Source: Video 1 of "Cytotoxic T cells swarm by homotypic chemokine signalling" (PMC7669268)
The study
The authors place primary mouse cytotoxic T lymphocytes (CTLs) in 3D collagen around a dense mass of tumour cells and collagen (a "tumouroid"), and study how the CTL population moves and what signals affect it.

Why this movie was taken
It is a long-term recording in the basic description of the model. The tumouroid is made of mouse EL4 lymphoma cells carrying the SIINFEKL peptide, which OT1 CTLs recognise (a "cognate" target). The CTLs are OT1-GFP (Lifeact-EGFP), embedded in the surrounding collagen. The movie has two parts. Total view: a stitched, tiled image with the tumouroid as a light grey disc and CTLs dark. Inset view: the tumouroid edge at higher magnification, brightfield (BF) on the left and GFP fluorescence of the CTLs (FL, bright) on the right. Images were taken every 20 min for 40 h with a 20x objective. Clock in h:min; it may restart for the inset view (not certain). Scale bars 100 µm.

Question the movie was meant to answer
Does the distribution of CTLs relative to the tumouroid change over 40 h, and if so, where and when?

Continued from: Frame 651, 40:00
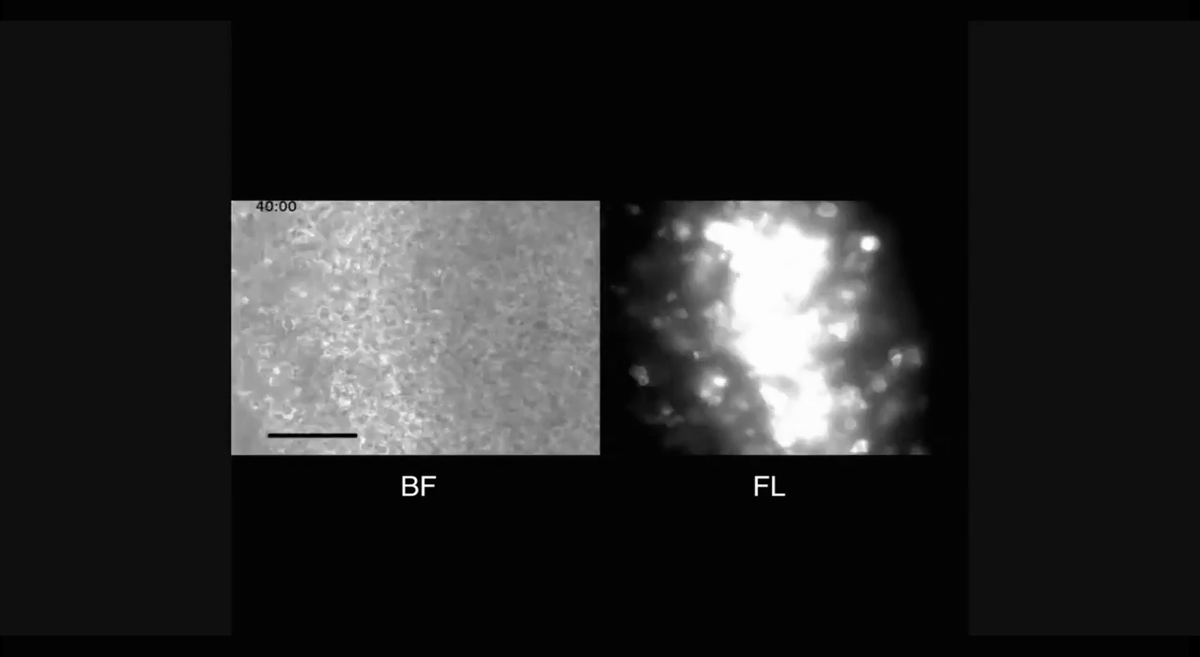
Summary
CTLs are motile killers that can crawl through collagen and normally stop when their receptor meets antigen. Here OT1 CTLs, dispersed in the collagen at 00:00, build up at the cognate EL4 tumouroid: they line its margin from 1:40, form a nearly complete ring by 3:40 and occupy a shell roughly 100 µm deep by 11:20. The inset confirms infiltration, with Lifeact-EGFP signal inside the tumour edge by about 6:40. The shell becomes almost continuous by about 18:40, while a collar grows gradually in the adjacent collagen, peaking near 35:20 and then thinning on several sides. The main front then advances little; a few CTLs reach about 200 µm, but the core stays almost free of visible cells. Antigen contact probably holds CTLs in the shell, perhaps helped by dense packing. Long-range attraction probably brings many of them in, but this movie alone does not show it; division and brighter GFP may add to the growth. The movie shows neither the signal, the cell tracks nor killing clearly.

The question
Yes: CTL distribution changes from dispersed to strongly concentrated in the tumouroid's outer shell. The movie answers this clearly for the pattern. Total-view frames at 00:00, 3:40, 11:20 and 22:00 show the shift, mostly in the first half, and inset frames at 00:00, 11:00 and 21:40 place the GFP-positive cells inside the edge. The later collar (densest 27:40 to 35:20) is a second, smaller change. The answer is only partial for amount and cause: saturation and haze prevent counting, and most cells seen in brightfield collagen show no GFP. Visible CTLs thin out equally near and far, which dimming or focus could also cause. In a companion recording no ring forms at a non-cognate tumouroid, so recognition is needed, but that alone cannot separate attraction from trapping.

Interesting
1. The shell gains signal about five times faster near 10:00 than in the first 4 h, and by 11:20 it holds several times the starting signal of all the visible collagen. Early arrivals might recruit others: stimulated CTLs secrete CCL3 and CCL4 and attract more CTLs (PMC10626425). In a companion recording, about 70% of CTLs more than roughly 0.5 mm from a cognate tumouroid already holding reactive CTLs moved toward it, against about half beside a non-cognate one. Confidence is moderate, since division or brighter GFP could contribute here. Track cells in this setting, block chemokine receptors and label dividing CTLs.

2. CTLs stop mainly in the outer 100 µm or so. This pattern is clear, its cause less so: antigen arrest, packing or limited imaging depth. Arrest is favoured because CTLs that find no antigen were reported to infiltrate more deeply (PMC10626425), and one cell here barely moved for about 20 h. Mix antigen-specific and non-specific CTLs at one tumouroid, and section it to find hidden deep cells.

3. Beside the tumour, cells crowd the collagen late, and many match no bright GFP. They could be escaping or dividing EL4 cells, or dim or dying CTLs; confidence is moderate that they are real, low on identity. Label EL4 cells in a second colour and add a death dye. A companion recording with such a dye shows dead cells increasing over 3 h in a cognate tumouroid with embedded CTLs, so killing is likely here too, though not shown.

